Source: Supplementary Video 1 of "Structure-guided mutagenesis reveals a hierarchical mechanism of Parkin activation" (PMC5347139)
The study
The authors put designed point mutations into Parkin, a protein that acts with the kinase PINK1 on damaged mitochondria, and compare how the variants behave in human cells and in cell-free assays.

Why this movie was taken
It compares four GFP-Parkin versions, each stably expressed in U2OS cells, after CCCP (20 µM), which depolarizes mitochondria. Columns, left to right: wild type (WT); S65A, which lacks the Ser65 site that PINK1 phosphorylates; W403A, designed to disrupt the contact between Parkin's REP and RING1 regions; and the double mutant S65A/W403A. Rows, top to bottom: GFP-Parkin (grey), Mito-RFP marking mitochondria (grey), and the merge (GFP-Parkin green, mitochondria red; overlap looks yellow). Widefield fluorescence, 20x objective, one image every 5 min for 90 min. The file has 22 frames, slightly more than this schedule gives, and there is no printed clock, so the exact time of each frame is unsure. No scale bar is visible.

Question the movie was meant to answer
After CCCP, does the distribution of GFP-Parkin relative to mitochondria change, when, and does this differ between the four versions?

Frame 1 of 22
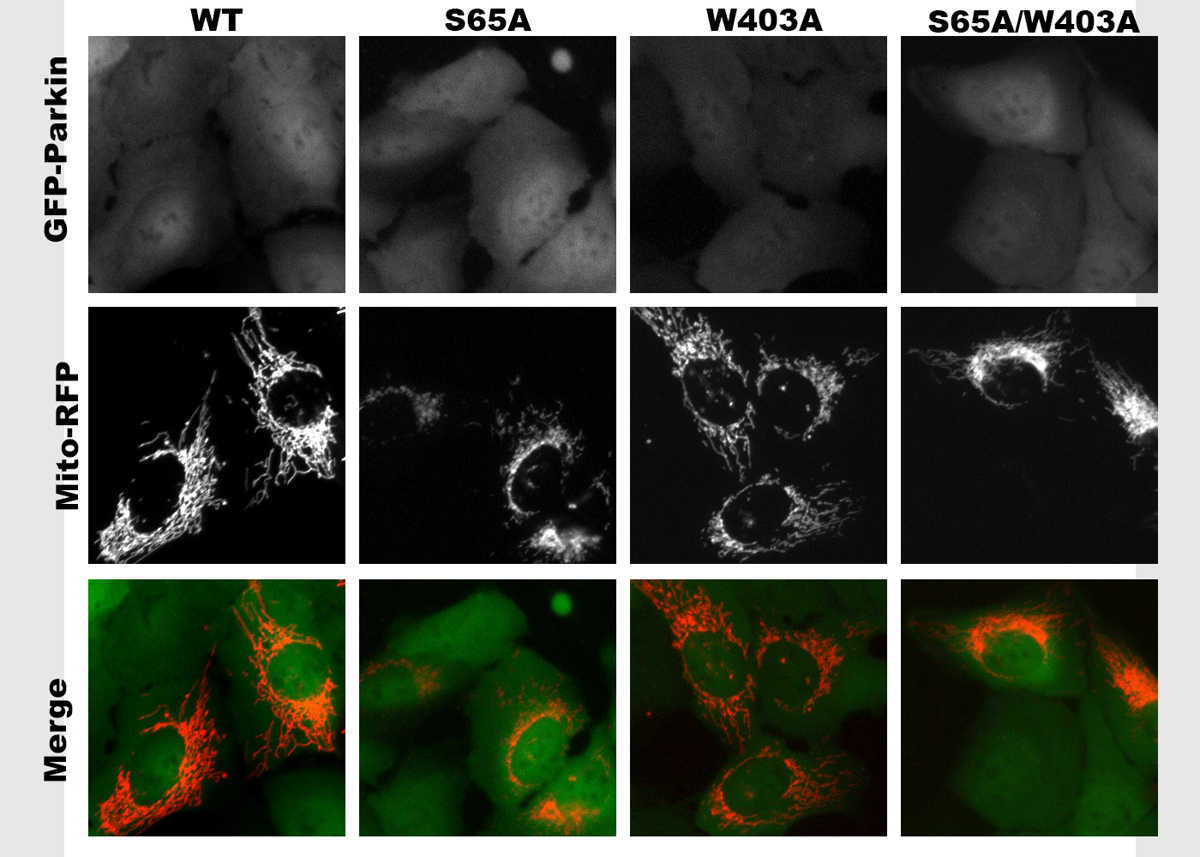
In all four lines Parkin is still overwhelmingly a dispersed, soluble protein: GFP-Parkin fills cytoplasm and nucleus, sparing what are probably nucleoli. The one hint of capture is a single faint speck in one W403A cell, on a bright mitochondrion beside the nucleus. WT and W403A mitochondria look healthy in shape, with long threads and networks around the nucleus; those of S65A are already shorter, so mitochondrial shape does not start equal in every line.

From other work, polarized mitochondria import PINK1 and it is degraded. CCCP collapses the proton gradient, so PINK1 accumulates on the outer membrane and phosphorylates ubiquitin. Phospho-ubiquitin captures Parkin, and PINK1 then phosphorylates Parkin's Ubl domain at Ser65, releasing its autoinhibition. Active Parkin adds more ubiquitin for PINK1 to phosphorylate, a feed-forward loop that marks mitochondria for mitophagy.

S65A should weaken that activation step, while W403A should loosen the REP brake on RING1. The double mutant asks whether a loosened brake can substitute for Ser65 phosphorylation. Nearly all W403A Parkin stays off mitochondria here, so loosening the brake alone does not produce general recruitment. Its GFP signal is also the dimmest, probably reflecting lower expression, so timing and location are safer comparisons than brightness. Some cells lack detectable Mito-RFP and can report only Parkin's pattern.

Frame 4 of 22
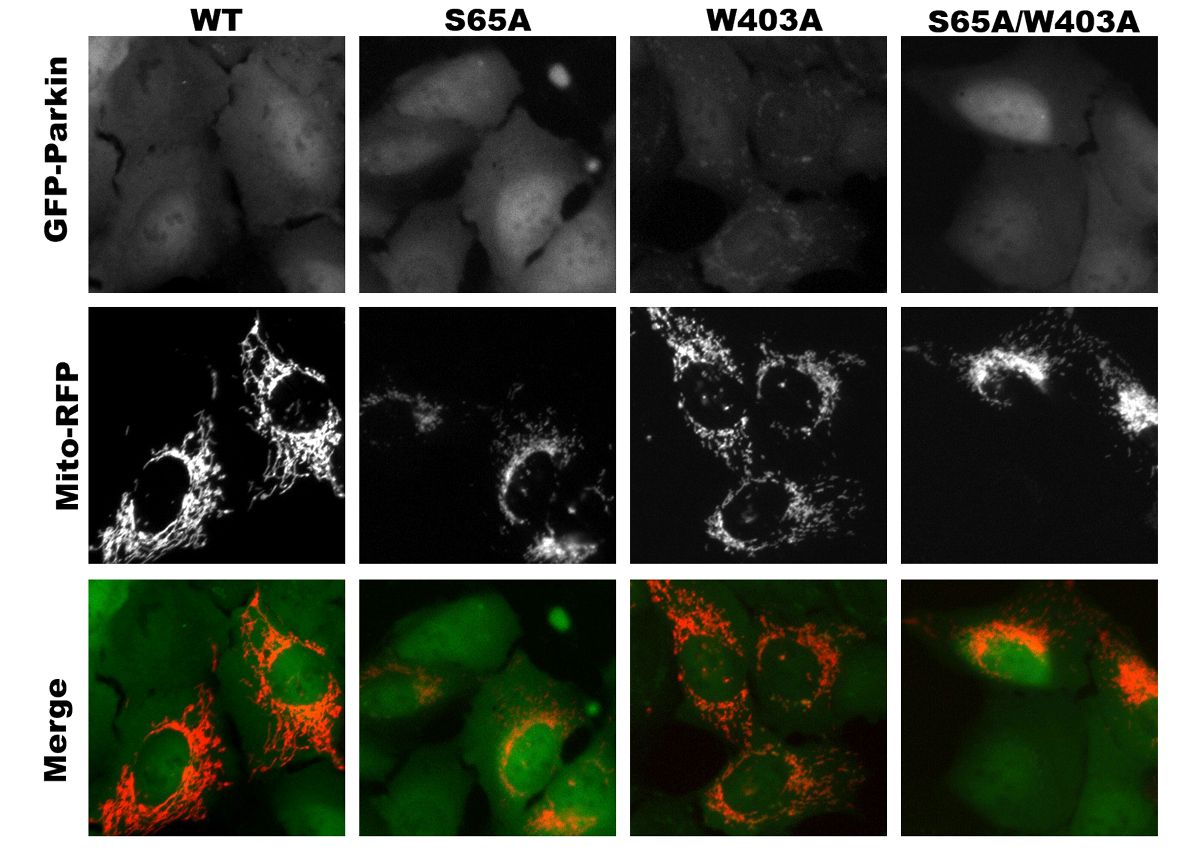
W403A Parkin is the first version to leave the soluble pool. One cell gathers a small cluster of GFP-Parkin on mitochondria below its nucleus by frame 2, all three labelled cells carry specks by frame 3, and by frame 4, roughly 15 min in, the deposits form arcs that begin to follow perinuclear Mito-RFP, so they are probably early deposits on mitochondria. Parkin in S65A, the double mutant and the two labelled WT cells stays essentially diffuse, but one unlabelled WT cell at the field edge forms faint specks in frame 4. A loosened REP brake therefore seems not to replace the damage signal but to let Parkin respond sooner, perhaps while PINK1 and phospho-ubiquitin are still scarce. W403A's dim soluble background also makes small deposits easier to see.

Mitochondria are meanwhile breaking up, from threads into short pieces in W403A and, more mildly, into kinked, shorter tubules in the labelled WT cells. Because those WT mitochondria change before visible Parkin arrival, this probably reflects depolarization itself: in other cells, lost potential activates OMA1, which cleaves OPA1 and blocks fusion while fission continues.

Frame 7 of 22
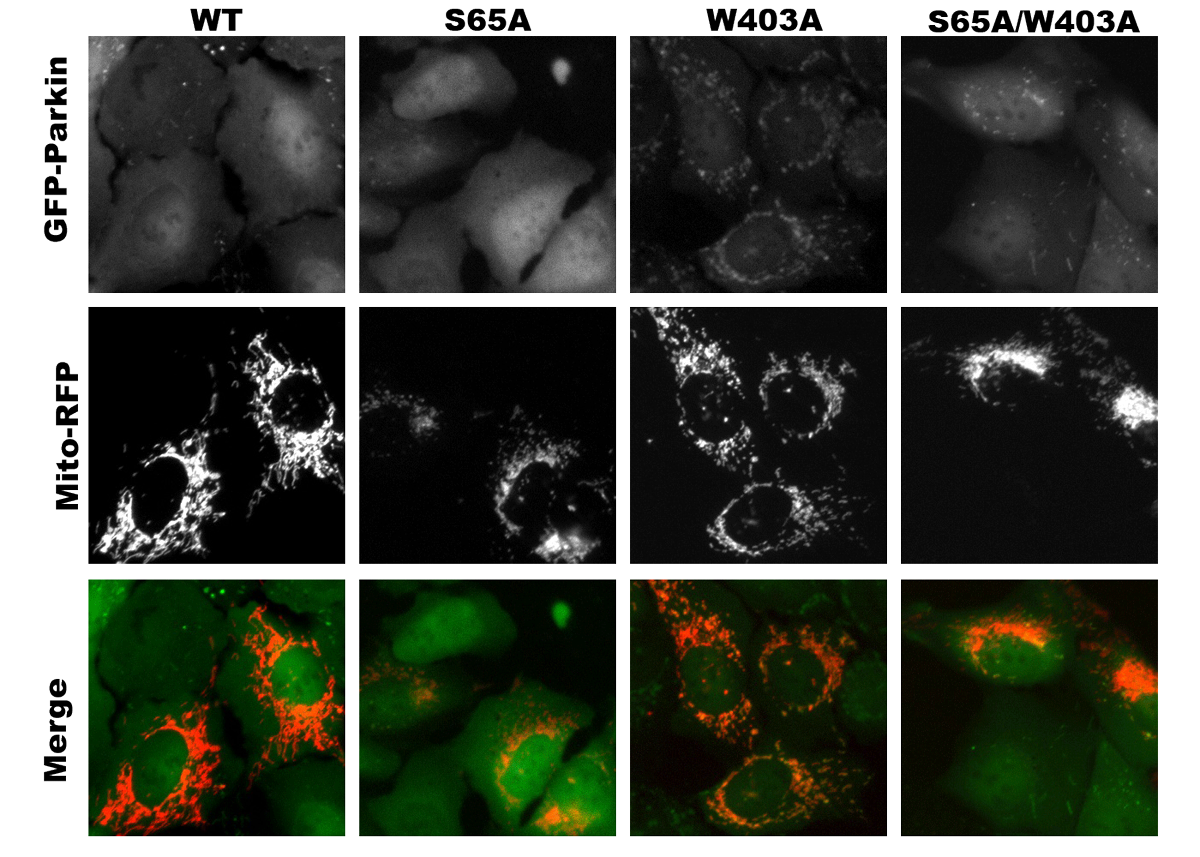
Parkin with a loosened REP brake can now gather even without Ser65, and nearly together across cells. In the double mutant the first GFP-Parkin specks appear in frame 5, and by frame 6, roughly 25 min into the movie, all the cells in view carry specks or short rods. Some rods lie in cells without detectable Mito-RFP, where their mitochondrion-like shape only suggests their location. The double mutant still lags W403A, so Ser65 phosphorylation probably adds speed even when the brake is loose.

S65A is no longer entirely diffuse: the weakly labelled cell forms fine specks by frame 6, some near its mitochondria, while its neighbours stay mostly soluble. Losing Ser65 therefore does not prevent capture, and phospho-ubiquitin binding alone can probably bring in some Parkin.

W403A deposits have multiplied and now trace the fragmented perinuclear mitochondria, which strengthens the mitochondrial reading of the first specks. This growth fits the feed-forward loop, although phospho-ubiquitin is not imaged.

WT Parkin starts unevenly: several edge cells form bright specks or threads from frame 5, while the two Mito-RFP-labelled cells keep it soluble. Cells probably cross the PINK1/phospho-ubiquitin threshold at different times. Those labelled cells' mitochondria keep shortening and drawing in toward the nucleus, again without visible Parkin.

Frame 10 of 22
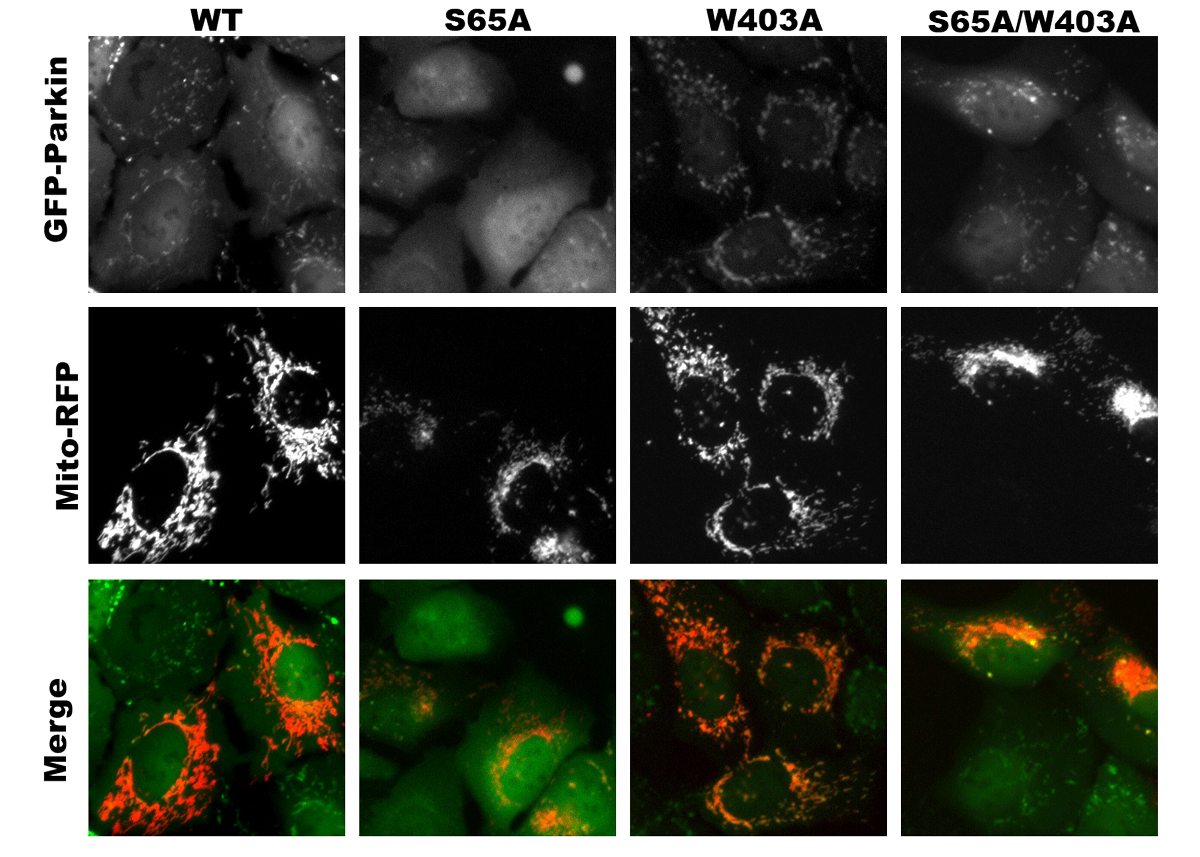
WT Parkin is now switching from soluble to deposited in most cells, including both Mito-RFP-labelled cells that held back before. Fine specks and short threads emerge around their nuclei by frame 9, roughly 40 min into the movie, yet much GFP-Parkin stays diffuse, so recruitment is partial. The merge understates it because Mito-RFP is so bright. This staggered onset supports a threshold that each cell crosses at its own time.

Double-mutant deposits roughly double in the central unlabelled cell, and its labelled cells gain overlap spots, strengthening the mitochondrial reading. W403A nears its maximum: deposits cover slightly more area while the soluble background falls by about a third. Total W403A GFP, steady through frame 6, has now dropped by about a quarter. Loss that begins only after recruitment is not what steady photobleaching would give, so recruited Parkin is probably being degraded.

S65A creeps forward cell by cell. Specks multiply in the weakly labelled cell, and in the lower-right labelled cell Parkin outlines a curved row of mitochondria by frames 8–10, but the large central cell remains diffuse. Slow, uneven capture fits phospho-ubiquitin binding without strong feed-forward amplification.

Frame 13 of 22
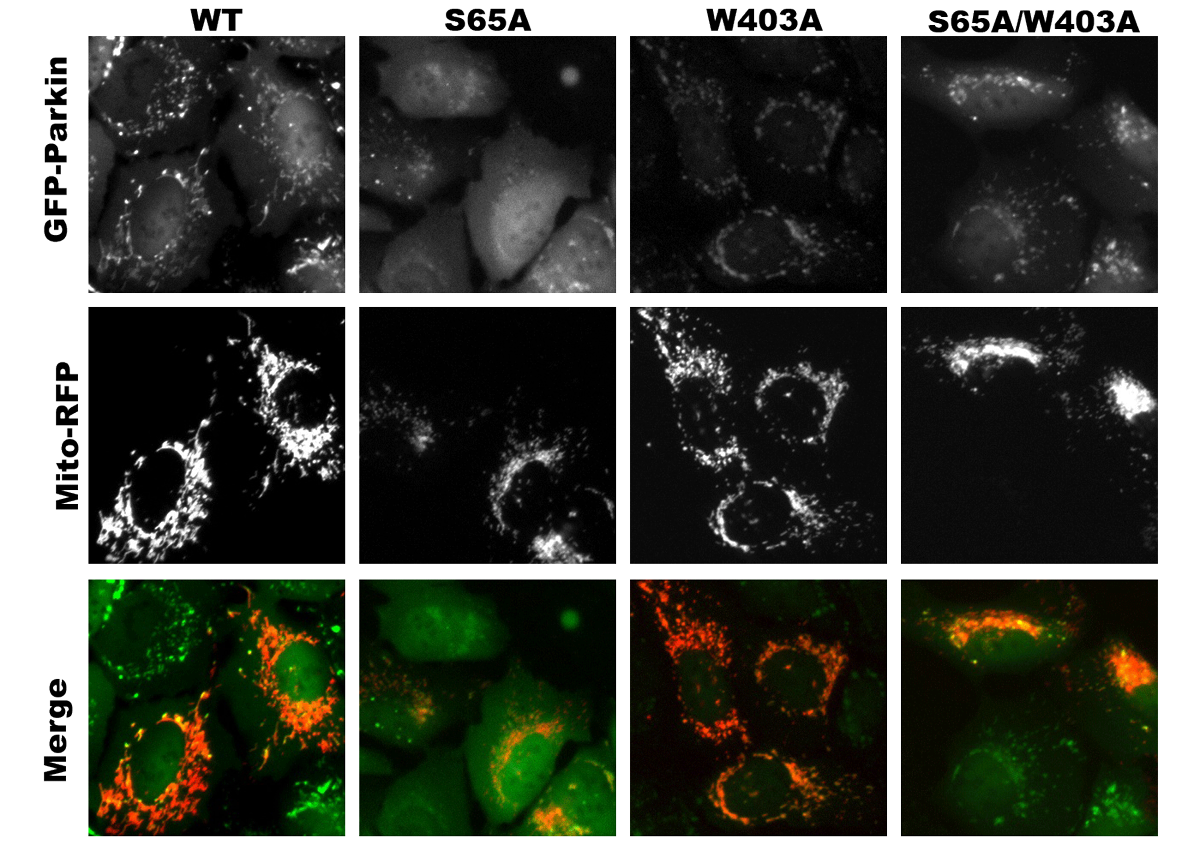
WT Parkin has entered its amplifying phase. Between roughly 45 and 60 min on the stated schedule, its fine specks grow into bright dots and short threads in nearly every cell, and overlap now appears along mitochondria in both Mito-RFP-labelled cells. The soluble background falls while total GFP stays within a few percent, so mitochondria are drawing down the soluble pool. A slow start followed by rapid growth fits the feed-forward loop, with Ser65 phosphorylation probably helping each arriving Parkin recruit more.

S65A deposits persist in the weakly labelled and lower-right cells and become clear in the upper cell, with the first faint ones in the large central cell. This supports weak, staggered capture, since most S65A Parkin is still soluble. The double mutant gains deposits steadily, especially in the central unlabelled cell, and stays well ahead of S65A.

W403A keeps its mitochondrial pattern while deposits and background both dim, to a little over half the starting GFP. S65A, imaged on the same schedule, loses essentially none and Mito-RFP barely changes. Photobleaching is thus an unlikely main cause, and turnover of recruited Parkin is probable; nothing shows release from mitochondria.

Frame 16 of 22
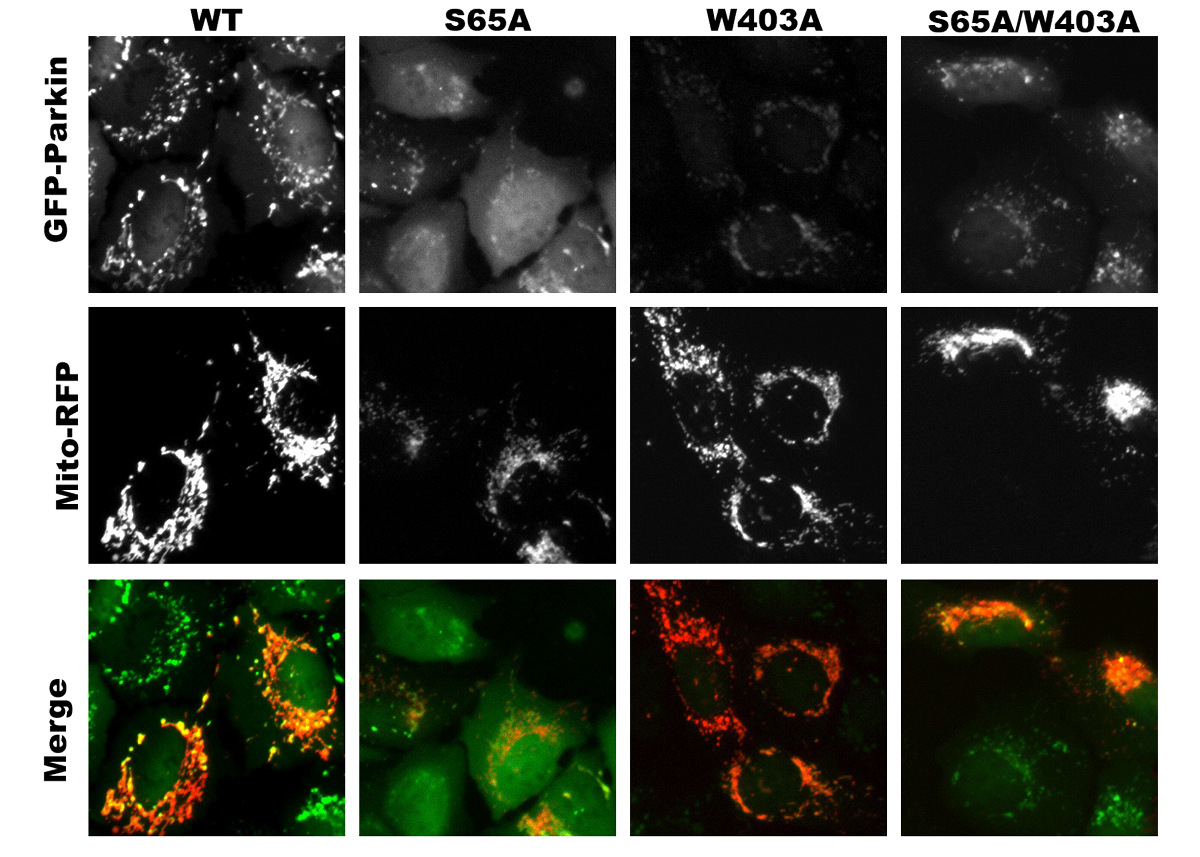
WT Parkin is still amplifying between roughly 60 and 75 min on the stated schedule. Its deposits brighten into thick dots and short threads, and strong overlap spreads along mitochondria in both Mito-RFP-labelled cells. In the lower cell, some mitochondria are heavily coated while neighbours carry little Parkin; GFP alone shows the same contrast, so bright RFP masking is not the whole explanation. This patchiness fits feed-forward recruitment acting locally, so an organelle that captures Parkin early probably captures still more. Visible GFP in cytoplasm and nucleus shows the soluble pool is not exhausted.

S65A keeps advancing: deposits brighten in the upper, weakly labelled and lower-right cells, and faint ones line the nucleus of the large central cell. The lower-left cell abruptly draws in at frame 15, so its sudden brightening is at least partly greater thickness rather than recruitment. Slow growth from a large soluble pool supports capture without efficient amplification.

Double-mutant deposits peak near frame 14 and then dim with the background. Its total GFP is now about a third below the start, the same decline that W403A began earlier, so loss again follows recruitment and probably reflects Parkin turnover. Mito-RFP persists in all four lines, so Parkin arrival has not yet led to visible mitochondrial clearance.

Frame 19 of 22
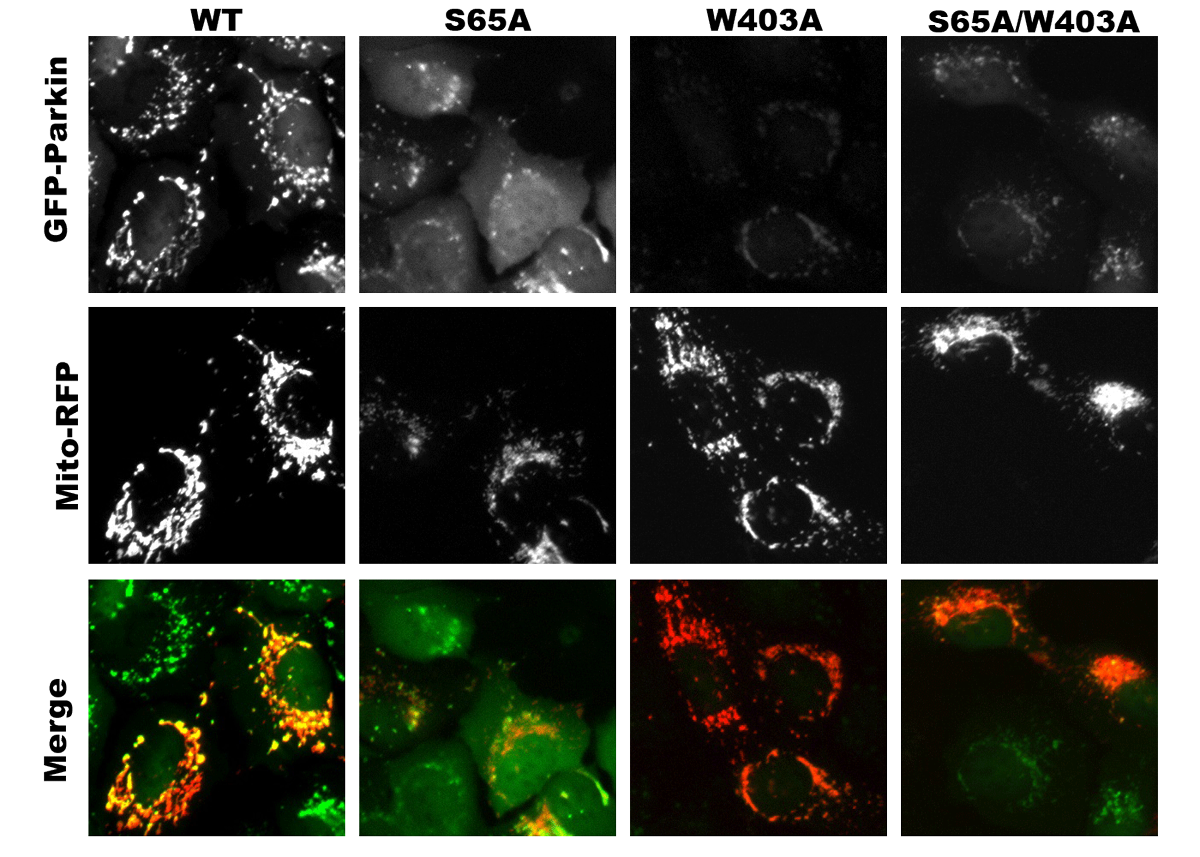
S65A Parkin is now making a clear advance, so capture without Ser65 continues to build even at roughly 75 to 90 min on the stated schedule. Its deposits brighten beside the nucleus of the upper cell, and fainter ones gather around the nuclei of the lower-left and large central cells. In the central cell they overlap perinuclear Mito-RFP, but much Parkin there stays soluble. Staggered, cell-by-cell onset fits a threshold reached slowly, probably as PINK1-made phospho-ubiquitin accumulates without efficient Parkin activation.

WT recruitment is approaching a plateau: the area covered by deposits has stopped growing. Its coated mitochondria look more beaded and clumped, with broader overlap in the lower labelled cell, while its diffuse and nuclear GFP keeps dimming. Total WT GFP also begins to slip, so some Parkin may now be lost as well as redistributed.

W403A and the double mutant have lost about two-thirds and one-half of their GFP, without any return to diffuse Parkin, while S65A keeps all of its signal. From other work, CCCP lowers Parkin levels through its binding to phospho-ubiquitin, with proteasomal degradation established for a related stress (PMC6690910), so similar turnover is probable here. The redder merges reflect GFP loss beside persistent Mito-RFP, which is evidence of neither Parkin release nor mitophagy.

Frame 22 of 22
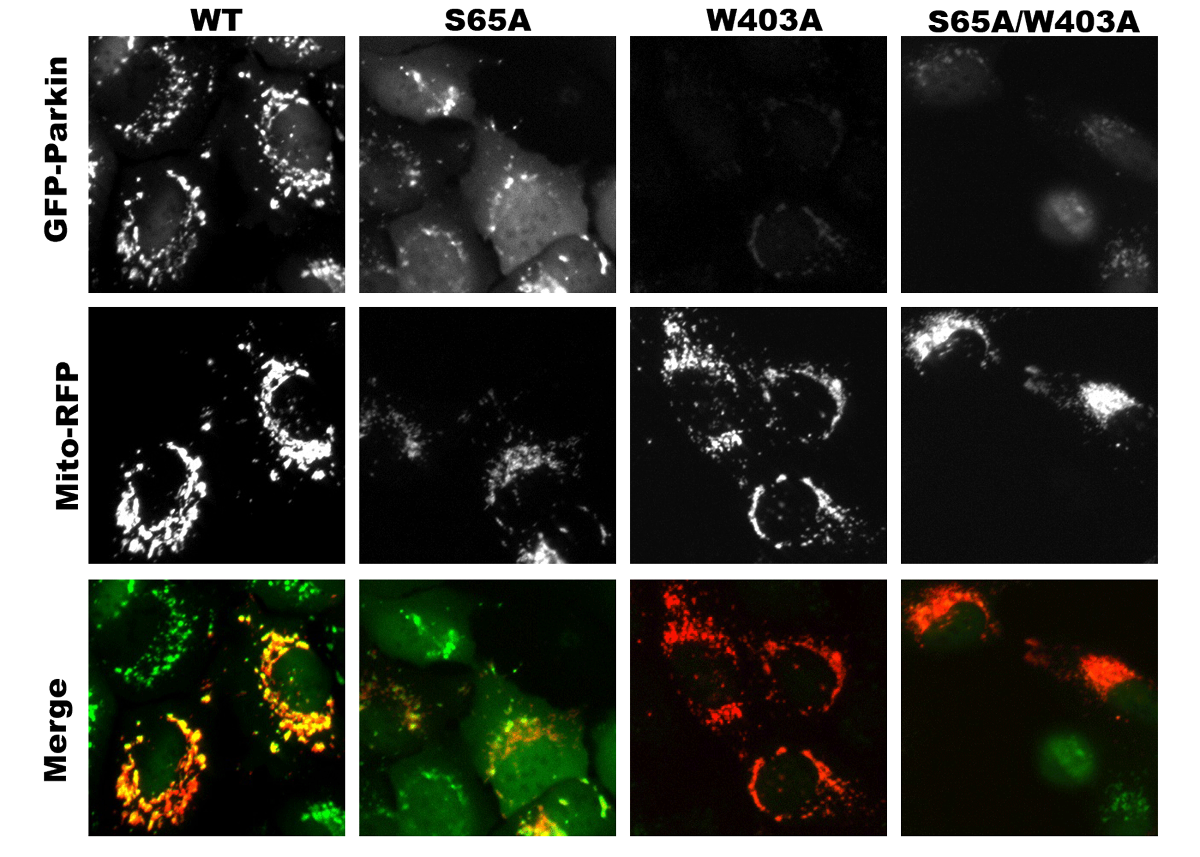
S65A Parkin ends the movie clearly recruited but incompletely so. Its perinuclear deposits have grown into bright dots and short rods in the upper, lower-left and large central cells, with overlap on some of the central cell's mitochondria, while much Parkin there stays soluble. Losing Ser65 phosphorylation therefore slows and weakens capture without abolishing it.

In the double mutant, the central unlabelled cell abruptly rounds up between frames 21 and 22: the spread cell is replaced by a compact, brighter, out-of-focus ball. Mitotic entry, CCCP toxicity or detachment could each explain this. Its total GFP does not rise, so the brightening reflects greater cell thickness, and the lost specks do not show Parkin release.

WT changes little in pattern, supporting a plateau, as its soluble pool shrinks further, and W403A fades in place to about a quarter of its starting GFP. Recruitment built up in the order W403A, double mutant, WT, then S65A. First cells were less cleanly ordered, because isolated WT and S65A cells began about when the double mutant did. Loosening the REP brake thus speeds recruitment, makes it more uniform between cells and partly compensates for lost Ser65. Mito-RFP persists in all lines, so mitochondrial clearance remains unseen.

